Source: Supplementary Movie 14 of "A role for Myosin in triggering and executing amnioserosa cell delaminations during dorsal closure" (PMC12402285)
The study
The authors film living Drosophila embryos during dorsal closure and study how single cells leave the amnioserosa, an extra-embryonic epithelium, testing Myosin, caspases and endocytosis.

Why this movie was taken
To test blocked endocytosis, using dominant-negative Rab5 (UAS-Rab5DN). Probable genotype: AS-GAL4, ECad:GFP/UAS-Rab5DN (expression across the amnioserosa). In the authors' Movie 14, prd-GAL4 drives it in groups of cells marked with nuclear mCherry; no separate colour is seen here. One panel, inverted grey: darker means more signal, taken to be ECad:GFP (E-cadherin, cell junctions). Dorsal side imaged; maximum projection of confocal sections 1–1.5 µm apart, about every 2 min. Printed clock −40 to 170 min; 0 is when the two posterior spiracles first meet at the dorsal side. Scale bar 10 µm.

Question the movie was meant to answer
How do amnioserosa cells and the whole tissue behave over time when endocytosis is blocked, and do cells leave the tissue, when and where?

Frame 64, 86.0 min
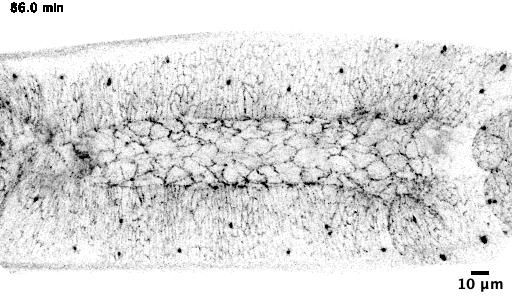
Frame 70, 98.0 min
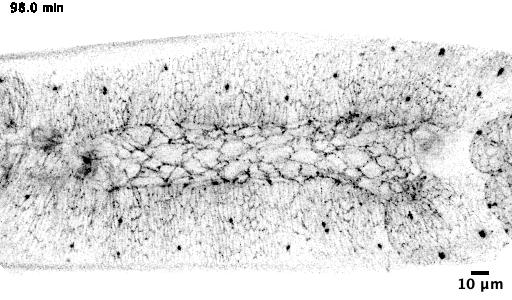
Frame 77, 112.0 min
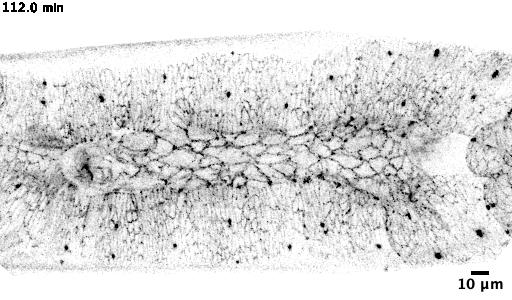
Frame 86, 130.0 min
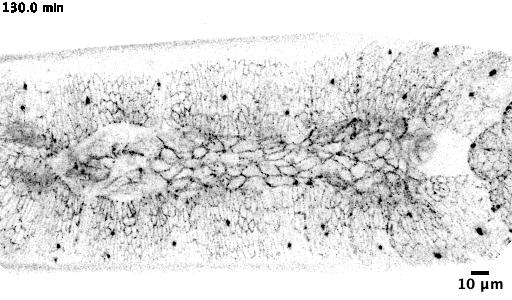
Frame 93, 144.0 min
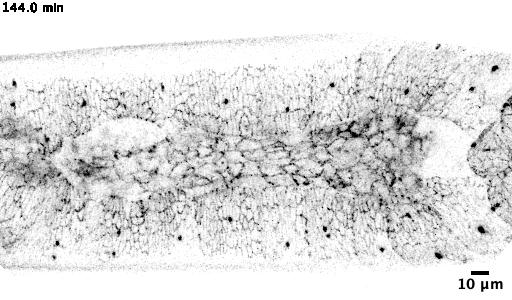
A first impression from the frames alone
Mid-gap closure stalls as the anterior amnioserosa margin detaches. The mid-gap narrows at about 1 µm/min until 86 min, then at 0.6 µm/min as in the control embryo. It falls to about 0.2 µm/min from 98 to 112 min, while clefts open along both anterior margins at 104-108 min. The clefts widen rapidly from 124 min, with recoil of the neighbouring epidermal spots. The sheet therefore contracts normally until its end attachment is lost. Inference: with Rab5 probably blocked, the limiting factor may be maintenance of adhesion at the amnioserosa-epidermis interface rather than force. The stall could also come first and cause the clefts.

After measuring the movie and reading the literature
Closure slows before the front tissue tears
In one fly embryo, thought to have blocked endocytosis, the narrowing of the back opening had slowed to about half before gaps became visible between the front of the covering tissue and the skin, so a visible tear did not start the slowdown.

First, the limits. This is one embryo, with no replicate of its genotype among the movies. The tests that would settle cause (depth sections, tension, laser cuts, more embryos) could not be run.

Dorsal closure normally ends with the two epidermal edges seaming together from both ends while the amnioserosa shrinks between them. In this embryo (probably AS-GAL4>Rab5DN) the edges approach, almost stop about 20 µm apart, and the anterior amnioserosa margin parts from the epidermis. The first reader proposed that the lost attachment stalls closure.

The stall is seen. Epidermal texture tracked beside both edges gives mid-gap convergence of about 0.9 µm/min until 86 min, 0.55 from 86 to 98, about 0.27 from 98 to 104 and 0.05-0.23 from 104 to 112. The upper cleft is first visible at 106-108 min, the lower later, and the margins recoil from about 124 min.

The proposed order is not supported. In 10 of 10 columns the rate is below 0.5 by 95-97 min, before any visible cleft. Slowing begins anteriorly at about 70 min. An unlabelled space also sits behind the amnioserosa from about 0 min while the middle keeps narrowing, though it could be tissue out of depth. Compared at gap widths of 38-31 µm, the control closes at 0.81-0.95 µm/min and this embryo at 0.42-0.53; low- and high-myosin embryos also keep closing.

Some measurements cut the other way. Near-arrest leads the cleft by only 3-13 min, close to the resolution. One mid spot pair still closes at 0.46 at 98-104 min; margins read by eye give 0.36-0.56 for 98-112; spot-break intervals are wide and the anterior pair breaks at about 107-116. By spot pairs the control also slows, and overlaps this embryo at 86-98 min.

I favour closure slowing first (about 55%). The mechanism is untested: I infer that missing end-seaming, seen here but in none of 5 comparison movies, and reduced junctional myosin reported for Rab5DN leave too little late force before a weak margin parts. Hidden detachment from about 70 min would rescue the first reader's idea.

The kind of event is known. Septate-junction mutants slow or arrest, then tear late, mostly anteriorly. AS>Rab5DN is known to slow closure and impair zippering, though those embryos finish. I found neither stall nor tear in the source text read or in Fig. 5; supplementary images, including Fig. S6D, were not viewed. Fig. 5A, captioned Movie 13, looks like a different, healthier embryo, so this may be an extreme or unwell case.

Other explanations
1. First reader's: loss of anterior attachment stalls the mid-gap. For: same region, anterior-first slowing, later recoil, and parting at x=110 at 104-112 min. Against: the mid-gap rate falls from 0.8-0.9 to 0.5-0.6 by 86-98 min, before any visible cleft. Survives only with invisible partial detachment. About 20%.
2. An unhealthy or poorly oriented embryo. For: faint, broken E-cadherin and no clean posterior end; Fig. 5A shows an AS>Rab5DN embryo at -30 min that looks clearly different; published AS>Rab5DN embryos finish closure. Against: early convergence (about 0.9-1 µm/min) is close to control. About 20%.
3. Normal late slowing. Against: at matched narrow widths control keeps 0.64-0.84, MbsN300 0.42-0.57 and ctMLCK 0.35-0.50. For: control spot separation also slows after 98 min. About 5%.
4. Clefts are tissue sunk below the stack. Cannot be excluded in a maximum projection; margin recoil favours real parting. This bears on the cleft, not on the stall, so it is not given a share.

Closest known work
Nearest: PMC9553006 (opened, passages): septate-junction mutants close slowly or arrest, then the epidermis tears from the amnioserosa late, more often in the anterior half, with reduced E-cadherin and apparently similar tension. Same sequence and place, many embryos; different genotype.
PMC3077405 (opened, passages): AS>Rab5DN slows closure and impairs zippering, but embryos complete closure; detachment is reported for epidermal Rab11DN and with lowered E-cadherin. Same perturbation, without an anterior tear in the passages read.
PMC10803605 (opened, passages): JNK and βPS integrin loss cause amnioserosa detachment; it states that the amnioserosa then keeps contracting. Different cause.
Left as new: only that one embryo labelled AS>Rab5DN slows, nearly arrests and then tears anteriorly.

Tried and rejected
Automatic margin tracing jumped between parallel junction lines; its rates were dropped. Margins read by eye there gave 0.36-0.56 µm/min for 98-112 min at x=225-300, higher than the texture rates and the reader's 0.2, so they disagree on how early arrest is reached. Brightness detector for clefts misses the thin early cleft, so its zero before 132 min is not evidence of absence. Splicing: frame differences are steady. Drift: cancelled by using both margins. Tracking settings: the order holds in all four, but single crossing times move by up to 14 min.

